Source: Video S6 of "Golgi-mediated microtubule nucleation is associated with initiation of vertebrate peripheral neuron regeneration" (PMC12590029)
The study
The authors dissect dorsal root ganglia from adult rats and dissociate them into single sensory neurons, which cuts off their axons. They culture these injured neurons and ask what part the Golgi apparatus and microtubule nucleation play in how the cells respond to injury, using imaging and drug treatments.

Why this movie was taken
It is the vehicle control for the drug experiments. The medium contains DMSO only (listed as 1% in F12 with N2 supplement), without the Golgi-disrupting drug Brefeldin A or the γ-tubulin inhibitor Gatastatin G2 used in companion movies. The neuron expresses GFP-GPI (green), which labels cell membranes and so shows the cell outline; the Golgi and microtubules are not labelled. Single panel, widefield time-lapse with a 40× objective, deconvolved. The caption gives 24–40 h after injury; the methods give one image every 10 to 20 min, and 49 frames over this span suggest about 20 min. No clock or scale bar is visible in the frames supplied.

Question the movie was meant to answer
How does the shape of an injured neuron in control medium change, if at all, over this period?

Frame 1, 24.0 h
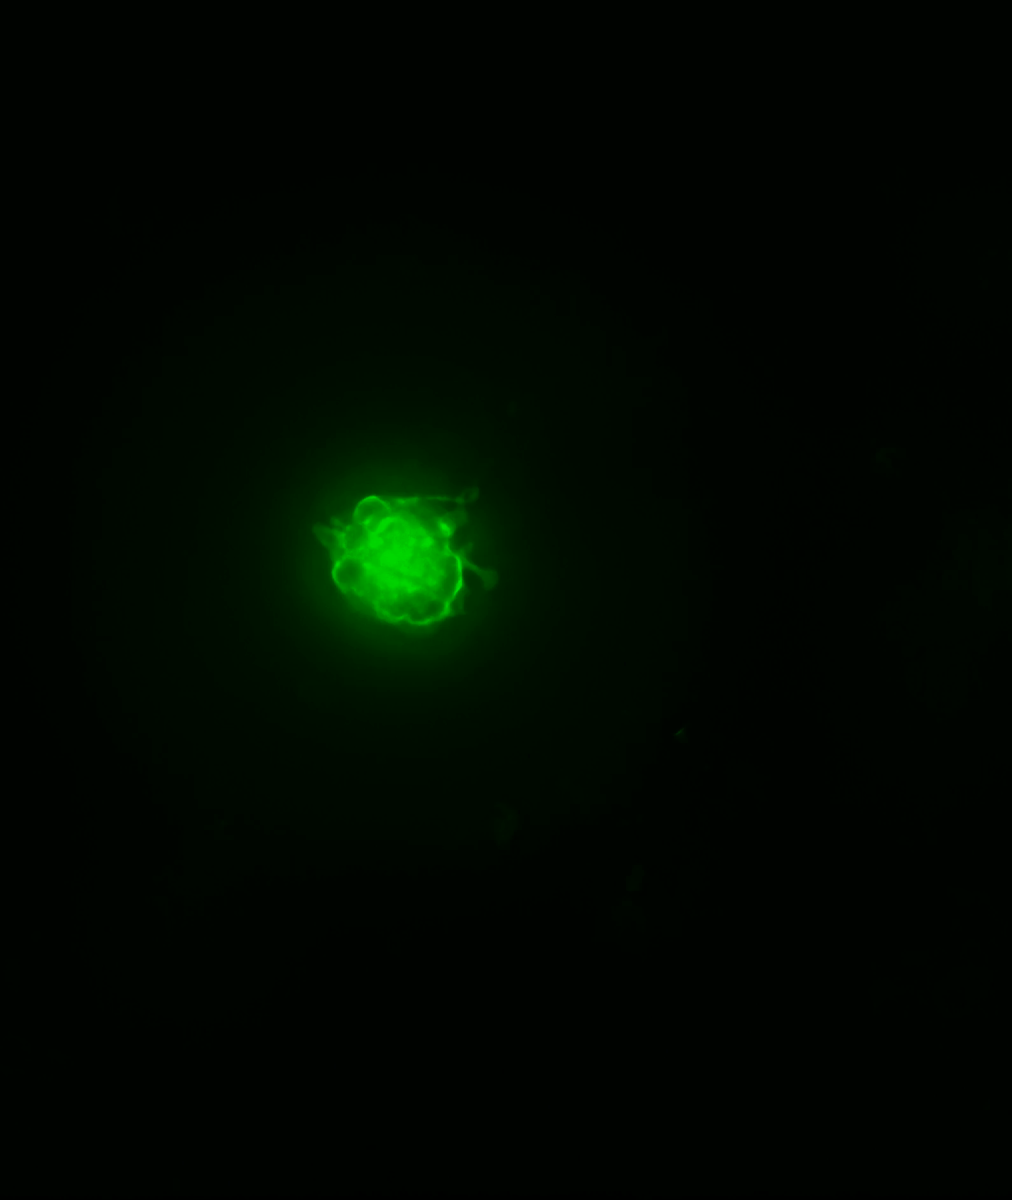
This is a single adult sensory neuron that has lost its axon and must rebuild a process from its cell body. In the ganglion such a neuron is pseudounipolar, with one stem axon that splits toward the periphery and the spinal cord. Regrowth needs new membrane, made in the ER, sorted through the Golgi and delivered to the surface, as well as microtubules that support the process and carry cargo. Work in other neurons shows that microtubules can be nucleated away from the centrosome, including at the Golgi, through γ-tubulin. The companion drugs target these two steps; this DMSO control shows what the cell does with both undrugged.

At 24 h the neuron is still compact and has no long axon, but its surface is already active. GFP-GPI, itself delivered through the secretory pathway, outlines a scalloped edge with rounded bulges and several short processes on different sides. Two processes are thin with widened ends, probably early growth cones, so no single direction of outgrowth dominates yet. The bulges could be blebs, ruffled membrane or surface pressed around attached satellite cells. The bright interior probably combines membrane above and below focus with GFP-GPI in transit, so it cannot be read as the Golgi.

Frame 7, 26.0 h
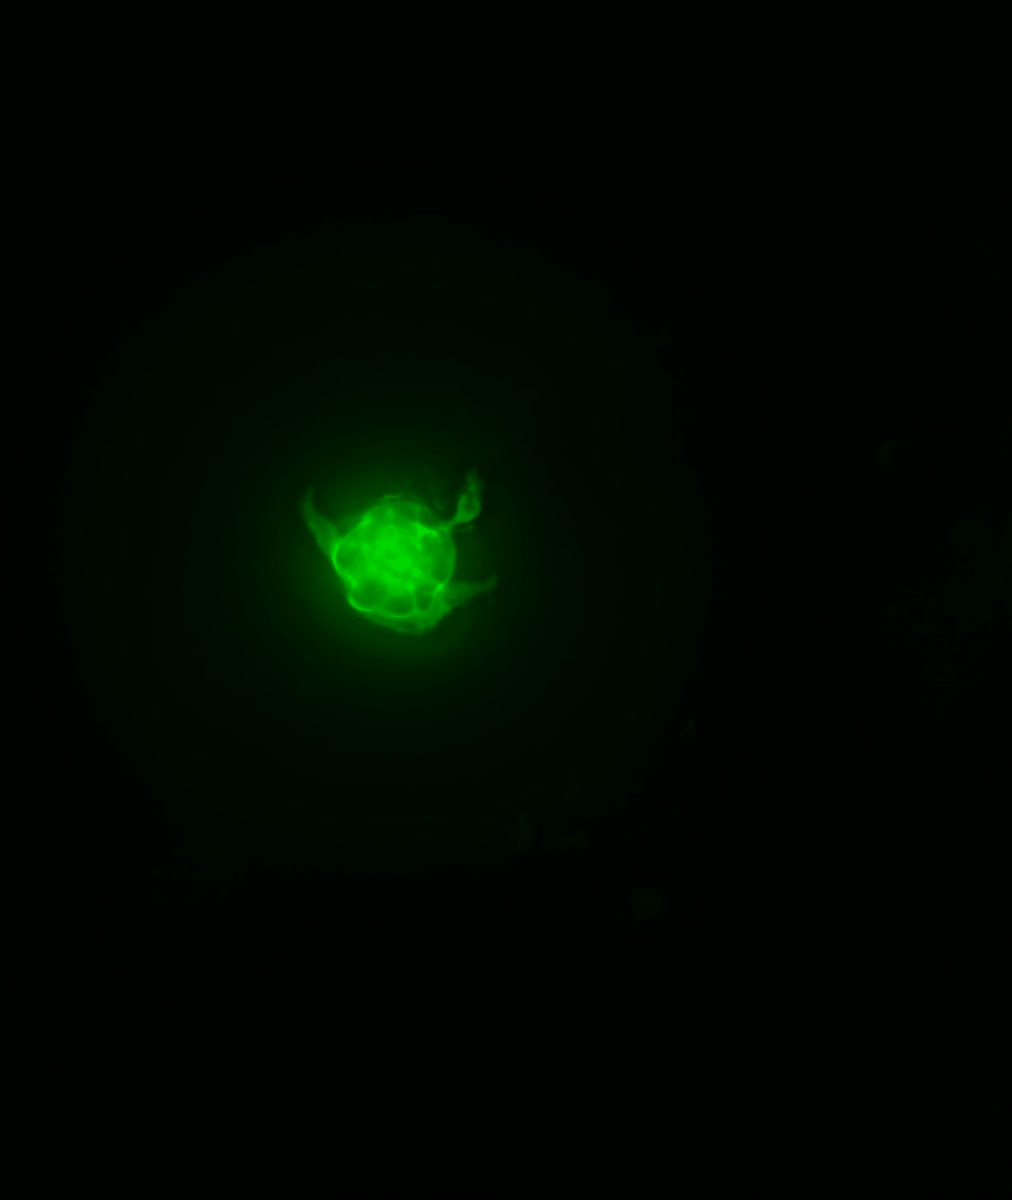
The neuron is reorganising its outgrowth rather than simply lengthening it: several small processes have given way to three larger ones on different sides of the cell body. One has grown from a short stub into a broad, tapering extension. A second has changed from a thin stalk into a wide-based, flattened process, although its tip reaches hardly any farther. The third has replaced a fine strand with a short neck and a swollen end, while small projections between it and the second have disappeared. This is probably actin-driven protrusion and retraction, with some processes gaining adhesion and membrane while others are withdrawn; whether microtubules have entered the survivors cannot be seen.

The rounded bulges also rearrange within tens of minutes: the prominent one beside the fine strand is gone by about 25 h, and others now line the opposite margin, with a thin skirt of membrane beyond them. Such turnover favours blebbing or ruffling over firmly attached satellite cells, though moving satellite cells remain possible. No process yet dominates as an axon.

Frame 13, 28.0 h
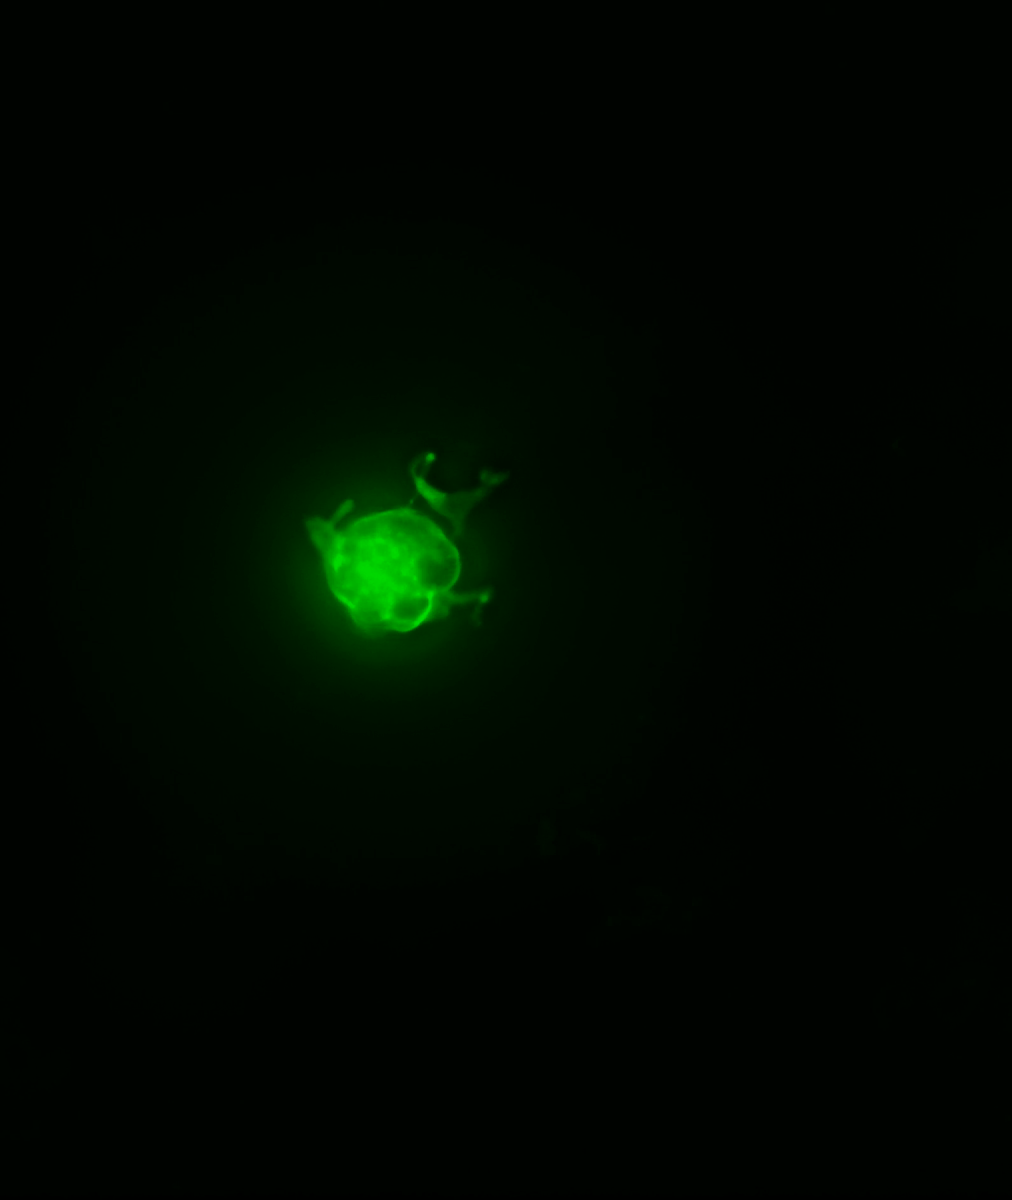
The neuron is spending its outgrowth on branching rather than on one long axon. The process with the swollen end gains a second arm by 26.7 h, first seen close to the cell body margin. By 28 h both arms spread from a thin, flattened web on a faint stalk. The curved edge between them suggests membrane under tension between adhesive tips, and a fine beaded strand from one arm to the cell body is probably a retraction fibre. The fork could come from a split growth cone or from a new process whose base merged with the old one; the early position of the second arm favours the latter.

The other processes remain unstable. The broad tapering one shortens and branches too: its tip is already blunt and two-pronged at 26.3 h, and one prong becomes a finger by 27 h, then thickens. The third retracts, re-extends as a thinner process and ends with a small fork. Meanwhile the cell body's scalloped margin smooths over much of its length, as several bulges give way to fewer, larger ones, further supporting a dynamic surface.

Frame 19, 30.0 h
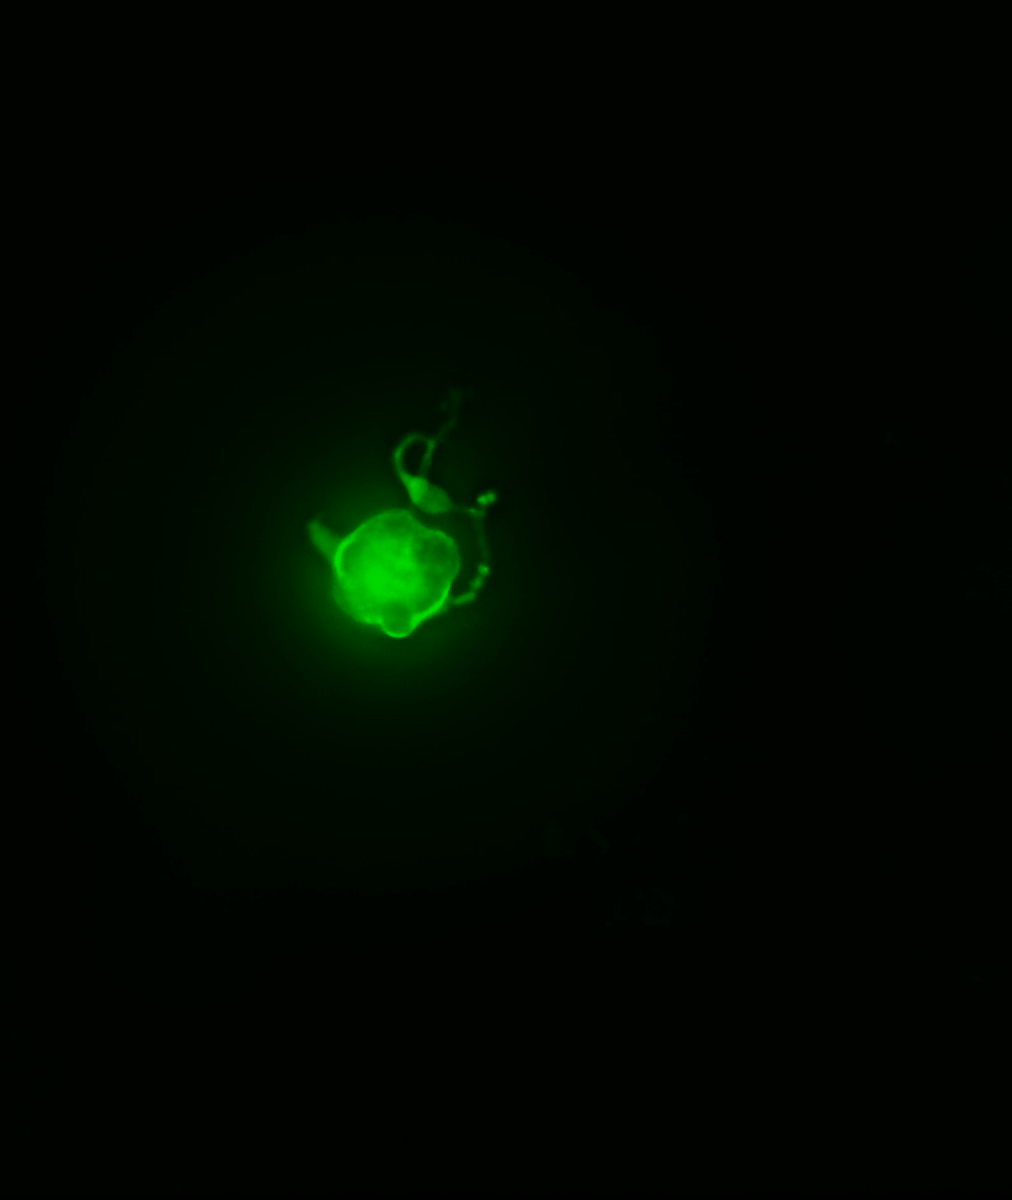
The neuron now turns one arm of its fork into its longest process so far, while the neighbouring arm thins. The favoured arm first curls into a hook. By 30 h its tip region has sent a strand back to the web and a faint, slender extension outward, ending in a small spread that is probably a growth cone. Most of this outward reach appears within the last 20 minutes, so it is a burst rather than steady growth. The web condenses into a spindle-shaped swelling, probably gathering membrane and cytoplasm; microtubule entry could help stabilise this arm but cannot be seen.

The other arm joins the third process through a thin bridge, faint at 29 h and distinct by 29.3 h. This may be self-contact between tips, though fusion is unproven. The bridge and third process then become beaded, suggesting thinning under tension or local cargo build-up. On the opposite side, the finger is lost or merges by 28.3 h, leaving a stub that hardly lengthens. The cell body's bulges keep rearranging.

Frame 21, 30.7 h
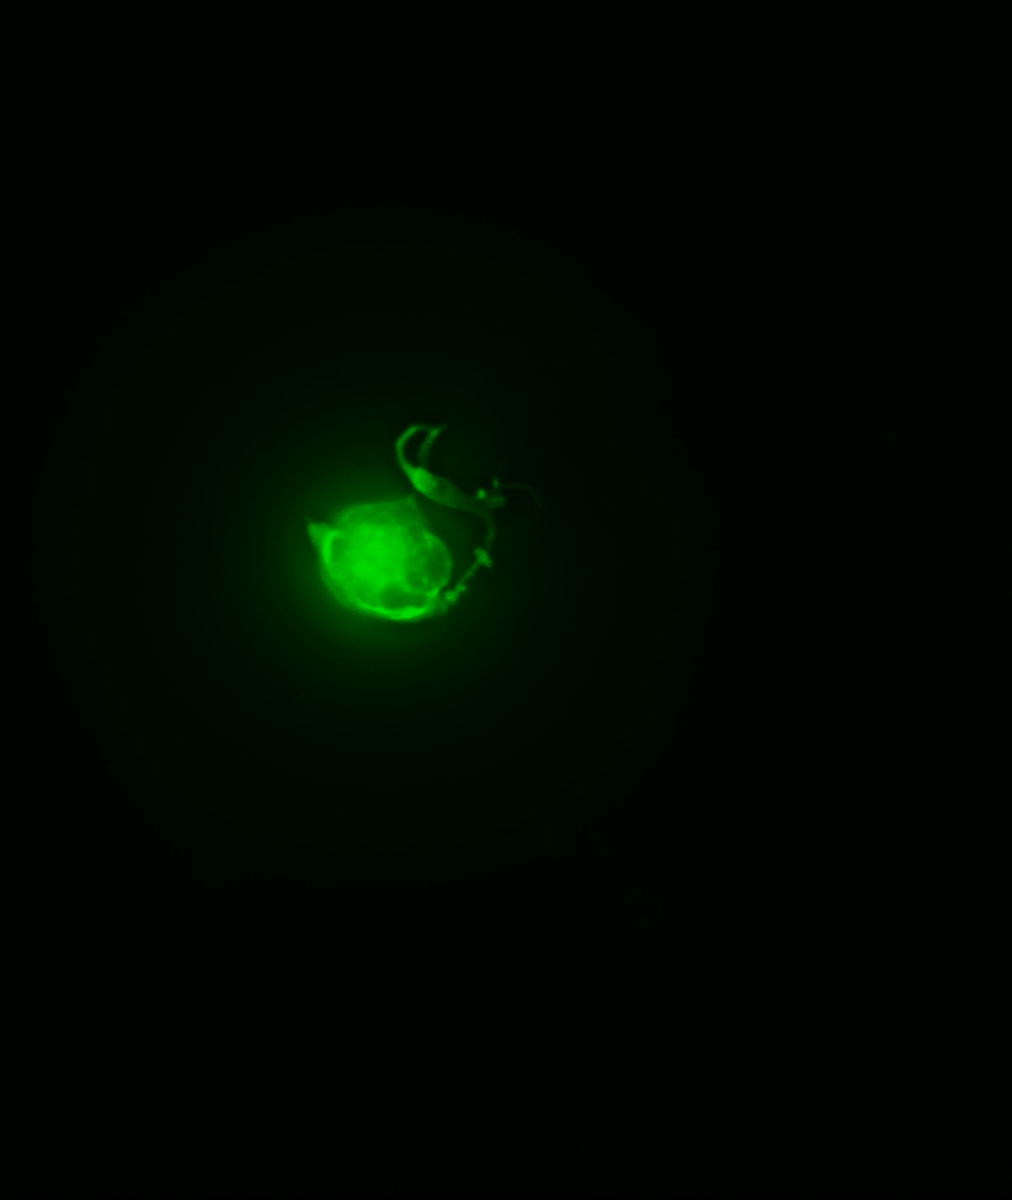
The neuron withdraws its longest process and shifts outgrowth to the other side of the fork. The slender extension is mostly gone by 30.3 h and nearly absent by 30.7 h, so the earlier burst was exploratory and did not commit that arm to becoming an axon. Its growth cone probably failed to adhere firmly or gain microtubule support.

Meanwhile the spindle-shaped swelling lengthens into the bridge, which becomes a broader, smoothly tapering process. Membrane and probably cytoplasm are moving into it, which makes a real connection with the third process more plausible, though overlap remains possible. A faint, curved filament appears beyond their junction by 30.7 h, probably a new filopodium or thin branch. The third process straightens between a bright node and the cell body, suggesting tension.

The cell body absorbs its prominent bulge, and its margin beneath the swelling rises to a blunt peak, perhaps pulled by the stalk or protruding anew. The opposite stub shrinks to a point.

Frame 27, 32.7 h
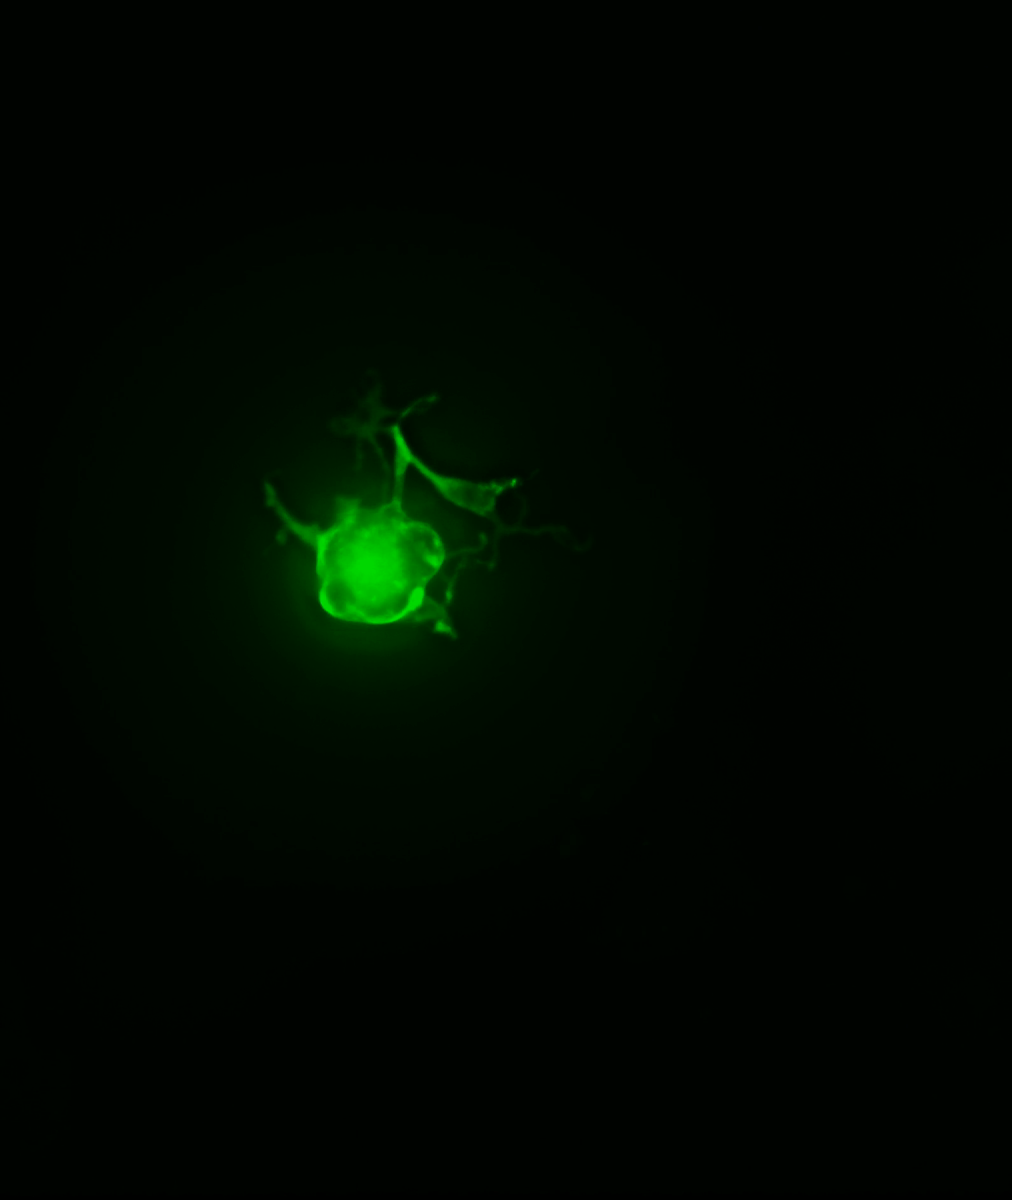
The neuron shifts to outgrowth on several sides, still without choosing an axon. The opposite stub regrows, becoming a long, slender process by 32.3 h, then bends back slightly. Near the third process's base, another extends by 31.3 h, shortens by 32 h and persists as a broad foot with a bright tip.

The cell body's blunt peak becomes the foot of a distinct stalk, supporting the idea that the stalk was pulling on it. The stalk thickens and straightens as the hook opens into one outward tip. That tip surges by about a third of a cell-body width by 32.0 h and loses the gain by 32.3 h, so this arm has now made and lost two bursts. The spindle-shaped swelling moves outward along the fork's other arm and becomes triangular, suggesting membrane and cytoplasm travelling down a tensed arm, perhaps on microtubules. A faint haze beside the stalk's apex at 32.0 h spreads into a fingered sheet, and by 32.7 h a thin branch reaches beyond the old junction; both are probably exploratory, actin-rich growth cones.

Fine strands link the arm to the third process by 31.7 h. By 32.7 h the third process has lost its taut, beaded form and frayed, suggesting released tension. The cell body rounds into larger lobes.

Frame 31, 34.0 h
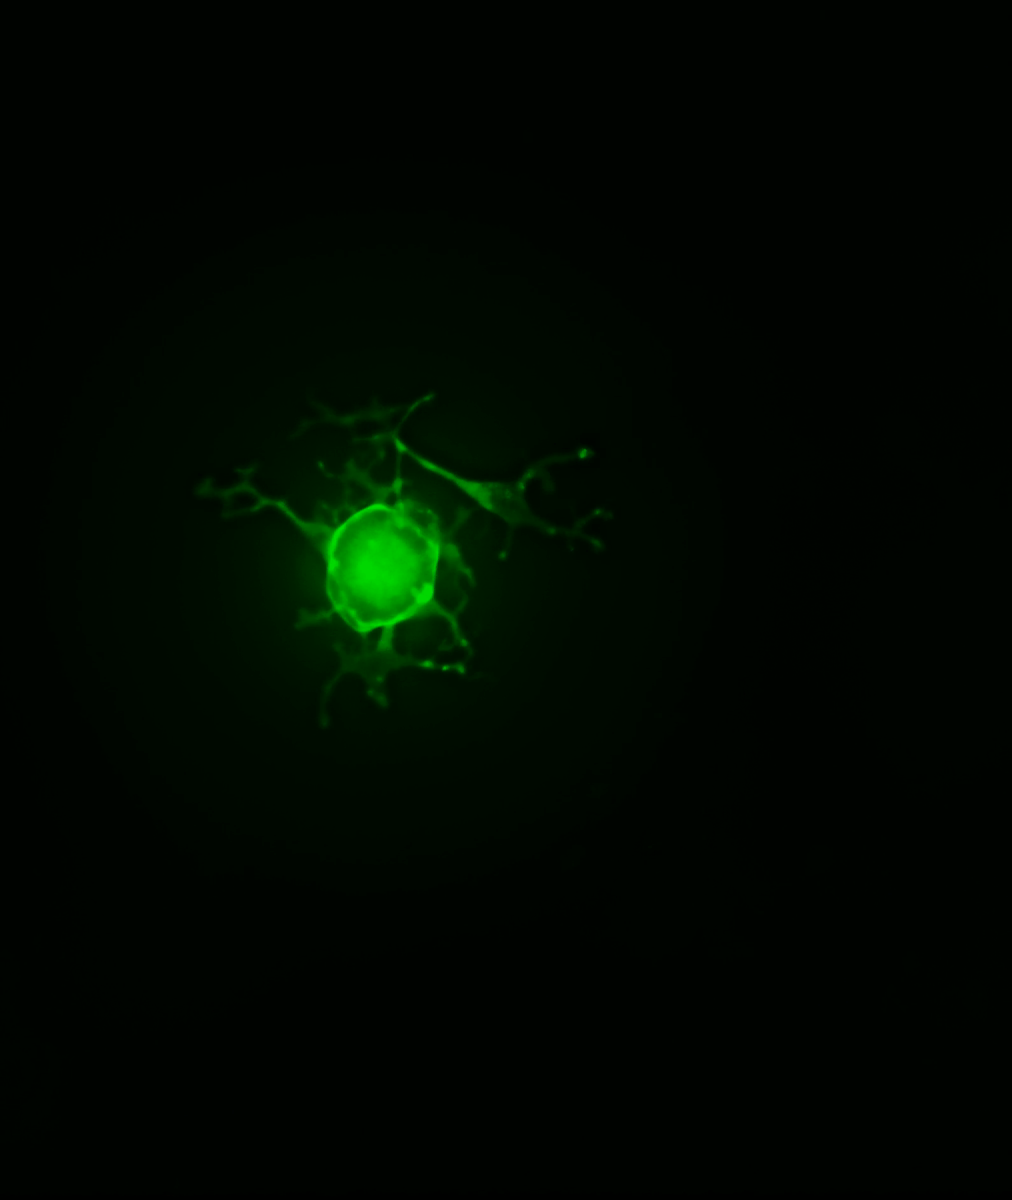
The neuron changes from a lobed cell into a rounded one with branched processes all around it, still without a dominant axon. The cell body's lobes flatten by about 33.3 h; the large one below the fork's arm turns speckled and fades. Their folded membrane may supply the new outgrowth, alongside secretory delivery, but GFP-GPI cannot separate these sources.

The fastest new growth comes from a previously bare margin: a small foot at 33.0 h becomes a broad, thin sheet by 33.3 h, then narrows into a necked process with several fingers. This resembles an actin-rich growth cone spreading and then consolidating, perhaps as microtubules enter its neck. The opposite process first shortens, then bursts outward between 33.3 and 33.7 h and branches.

The triangular swelling moves farther out as the arm behind it thins, supporting outward transport of membrane and cytoplasm. Two branching extensions now lead from it, while the stalk becomes slender.

